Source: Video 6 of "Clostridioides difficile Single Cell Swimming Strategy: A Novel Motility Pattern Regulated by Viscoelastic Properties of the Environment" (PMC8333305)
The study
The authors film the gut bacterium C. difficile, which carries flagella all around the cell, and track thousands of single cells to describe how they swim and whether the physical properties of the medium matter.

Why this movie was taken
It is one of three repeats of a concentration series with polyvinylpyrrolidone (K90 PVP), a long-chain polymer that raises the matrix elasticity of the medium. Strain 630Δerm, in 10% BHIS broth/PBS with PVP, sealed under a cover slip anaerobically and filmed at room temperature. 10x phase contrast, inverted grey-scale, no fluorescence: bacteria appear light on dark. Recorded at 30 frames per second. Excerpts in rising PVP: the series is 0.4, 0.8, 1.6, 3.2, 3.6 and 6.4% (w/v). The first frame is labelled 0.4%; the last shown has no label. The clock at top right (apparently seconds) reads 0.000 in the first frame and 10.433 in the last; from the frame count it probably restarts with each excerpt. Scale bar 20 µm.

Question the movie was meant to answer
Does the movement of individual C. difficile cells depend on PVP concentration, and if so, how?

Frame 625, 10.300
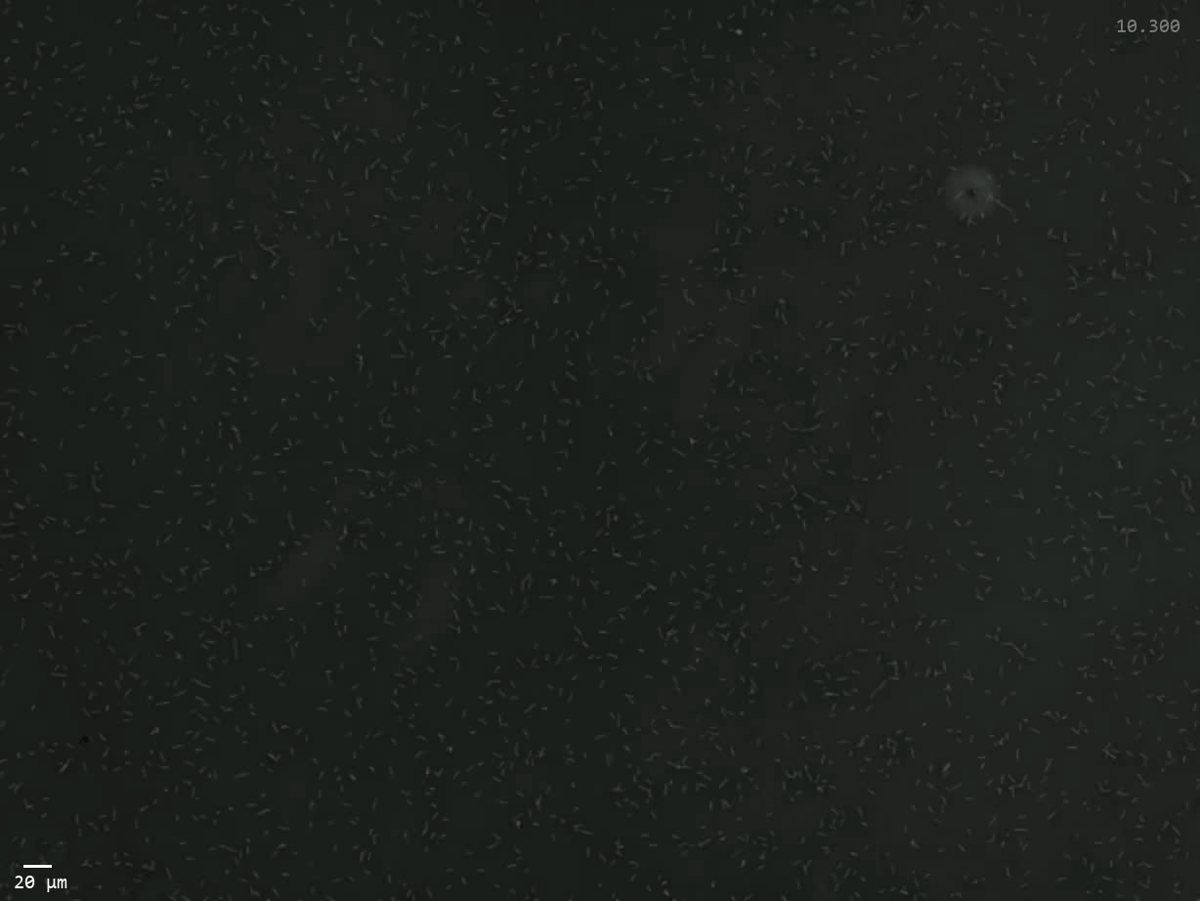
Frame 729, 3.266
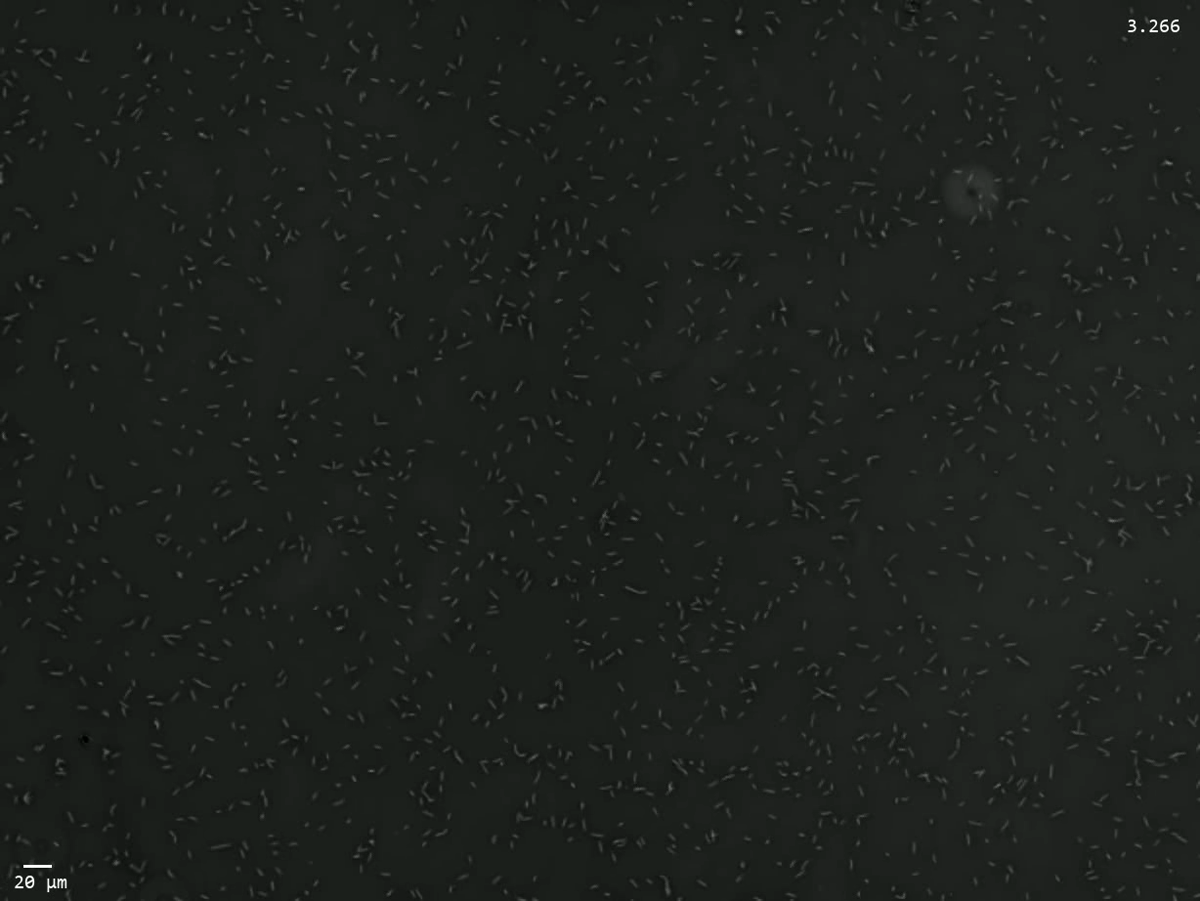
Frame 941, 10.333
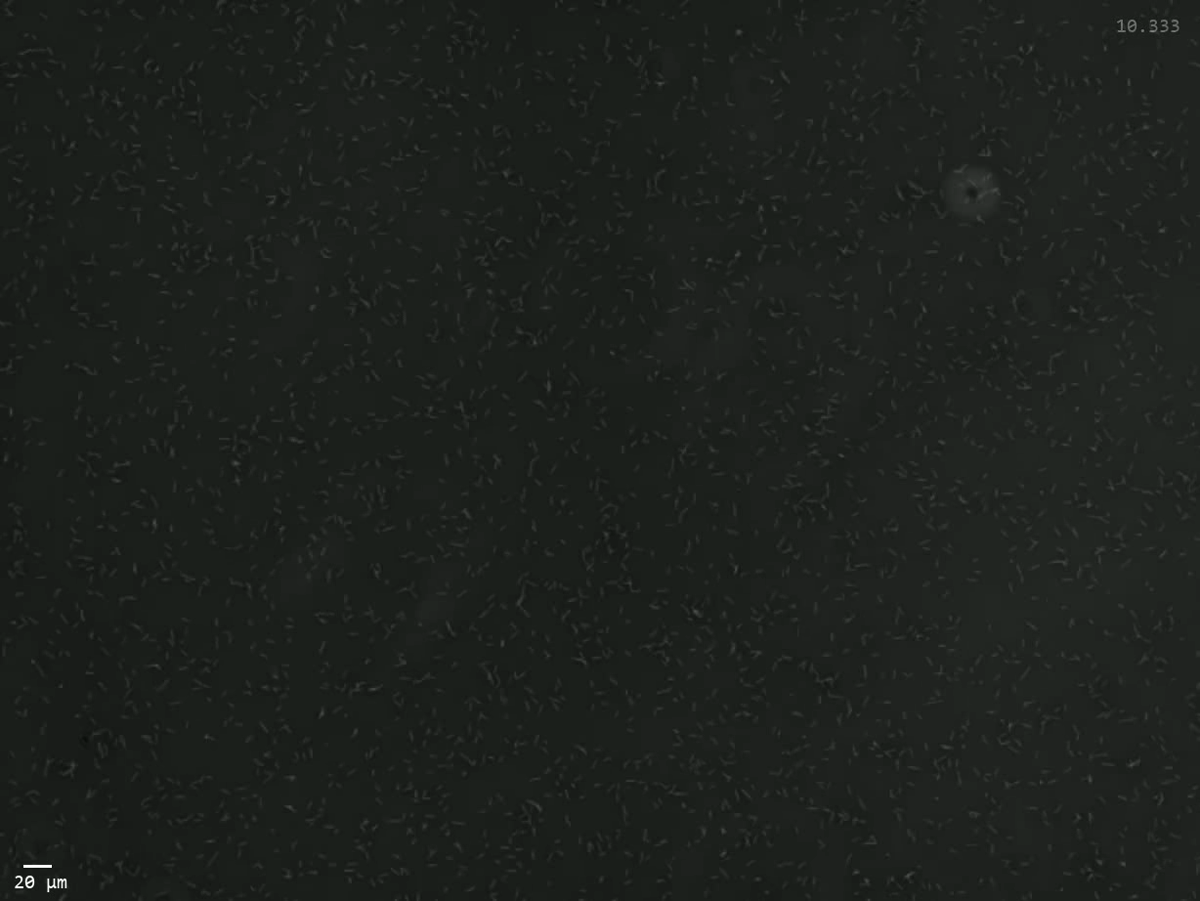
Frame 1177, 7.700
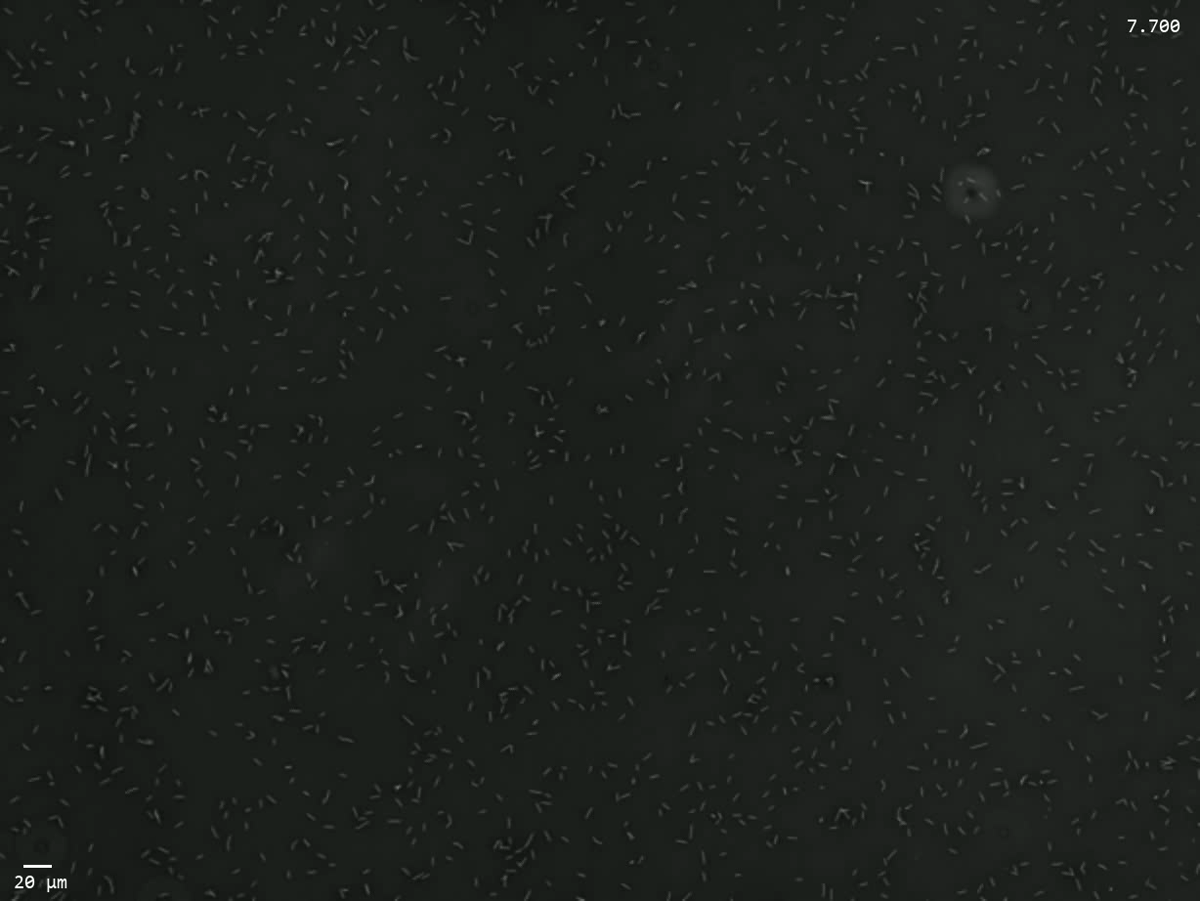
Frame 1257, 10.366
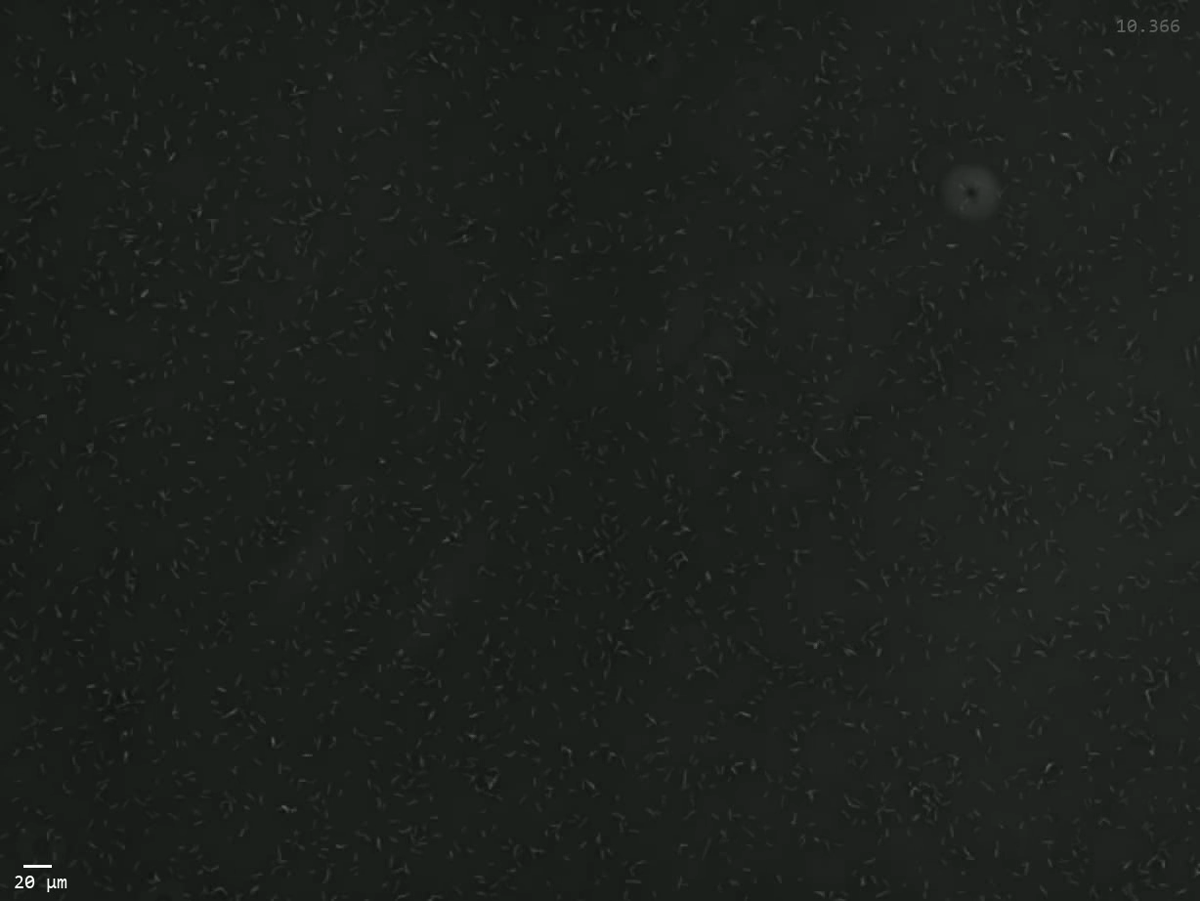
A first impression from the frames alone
Loss of reversals between 1.6% and 3.2% is abrupt, not proportional to dose. Seen: the one-way interval is about 0.25 s at 0.8% and about 1 s at 1.6%. At 3.2% swimmers show at most about one reversal in half a minute. Two successive doublings of PVP thus lengthen the interval about fourfold and then at least about thirtyfold. Inference: a smooth effect of load on motor switching would not obviously give such a jump. It looks more like a threshold, perhaps where polymer chains begin to entangle, or where all filaments join one stable bundle and the cell changes swimming mode. Each dose is a separate sample, and the fixed cells at 3.2% show that the preparations differ.

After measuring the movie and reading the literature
Thicker polymer nearly stops bacterial back-and-forth swimming
C. difficile cells that reverse every one to two seconds in 1.6% PVP reverse at least nine times less often in 3.2% in all three repeats, a steeper drop than the previous doubling gives, but whether this is a threshold was not tested.

The test that would decide between a threshold and a graded effect, closely spaced doses between 1.8 and 3.2% from one culture with rheology, cannot be run on these films. What follows measures steepness only, in one strain.

C. difficile moves along its own long axis and switches direction. Counting reversals with the same test at every dose, the mean interval in this movie rises from 0.38 s at 0.8% (near the sampling limit) to 1.12 s at 1.6% and 9.7 s at 3.2%. Movies 5 and 7 go from 0.69 and 0.78 s to 1.38 and 1.91 s and then to 30.3 and 32.4 s. The second doubling thus lengthens the interval more than the first in 3 of 3 series: 8.6, 22 and 17 times, against 2.9, 2.0 and 2.4. At 1.6% almost every cell reverses (546 of 562, 310 of 322, 328 of 351); at 3.2% few do (81 of 265, 58 of 602, 59 of 573). The detector finds 24 of 27, 109 of 109 and 138 of 139 artificial reversals placed in 3.2% tracks, so it is not blind.

The 3.2% intervals are minima, since many events there are contacts between cells. A stricter test on isolated cells leaves 5 events in 486 s, 2 in 1,382 s and 0 in 1,696 s, but it also misses fast reversals, so I do not use it for comparing doses.

"Abrupt" goes further than the counts. A rate falling exponentially with concentration predicts second steps of 8.7, 4.0 and 6.0 times. Movies 5 and 7 exceed this; this movie does not. At 1.8% the interval is 1.9 s, no longer than the slowest 1.6% repeat, and the cells form one population, not two modes. Above the supposed transition there is no consistent plateau: from 3.2 to 3.6% the interval triples here and halves in Movie 7. The large difference between 1.6 and 3.2% is seen; a threshold, entanglement or bundle locking is untested.

A smooth mechanism is known. Patteson et al. describe E. coli switching as falling exponentially with load, although the source paper finds that glycerol does not reproduce the effect in C. difficile. Caulobacter in PEG shows no significant change in switch interval.

The source paper already shows the event: tracks go from compact at 1.6% to wide at 3.2% in three repeats, and it concludes that elasticity strongly reduces switching. Its turnaround figures cover 1.6% only. Added here are the intervals per dose and the comparison of steps, not a new phenomenon.

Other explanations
1. True threshold (chain entanglement, or one stable flagellar bundle), about 20%.
For: exceeds exponential in 2 of 3 series.
Against: this movie fits an exponential (8.6 against 8.7). The rate still falls from 3.2 to 3.6% here (9.7 to 29.8 s), not a plateau, and rises in Movie 7 (32.4 to 15.6 s). 1.8% is unimodal. At 2%, two other strains give intermediate strict intervals (12.2 s, 109 events; 4.2 s, 193 events). Flagella and chains are not visible.

2. Culture or preparation as the main cause, about 10%.
For: each dose is a separate sample; 1.6% differs between repeats (1.12-1.91 s same test, 1.56-4.86 s strict); motile share at 3.2% is 51 / 92 / 86%.
Against: same direction in 3 of 3, including the two series with few fixed cells.

3. Tracking artefact as the main cause, about 5%.
Contacts add false reversals at 3.2% and so hide the effect; injected reversals are recovered 24/27, 109/109, 138/139. Undersampling at 0.8% in this movie makes its first fold uncertain.

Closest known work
PMC8333305 (source, opened): nearest. Same cells and doses; already reports fewer turnarounds and infers reduced switching. Left as new: the interval at each dose and the comparison of the two steps. No new phenomenon or mechanism.

PMC4938119 (Patteson 2015, passages opened): E. coli in dilute polymer; run time 0.9 to 3.5 s, switching modelled as exp(-load). Same kind; smaller change, tumbles not reversals, attributed to viscosity.

PMC8440544 (Antani 2021, passages opened): load inhibits E. coli switching, then adaptation restores it.

PMC4302598 (Gao 2014, passages opened): Caulobacter in PEG/PEO, no significant change in switch intervals unless the motor stalls. Contrasting.

PMC10098170 (C. difficile nutrients, passages opened): 3.6% PVP; no dose series in the passages read.

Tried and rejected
- My first draft compared folds from different estimators (autocorrelation at low dose, strict counts at high) and concluded acceleration beyond exponential in all three series. With one test at every dose this holds in 2 of 3 only.
- Strict counting is unusable at 0.8% (3.86 s in this movie, against 0.27-0.38 s by other measures), because its arms are longer than the runs, and it probably undercounts at 1.6% too. Its fold changes are not quoted as primary.
- The strict 3.2% intervals for Movies 5 and 7 (691 s; none in 1,696 s) exceed what the paper's 67-86% of runs of at least 10 s suggests (roughly 25-66 s if exponential, my inference); same-test values of 30-32 s agree better with the paper.
- 0.4% is undersampled and not used.
- Two modes mixed at 1.6-1.8%: not seen in rate histograms, though a few long runners appear in the trails.
- Fixed cells as the cause: Movies 5 and 7 have few at 3.2%.
- Movie 8: DSM 28670 had only 24 motile tracks; DSM 100005 gave 0 strict events in 960 s at 2%, against intermediate values elsewhere; strains differ, so this decides nothing.
- A check stopped on a print error after its pictures.

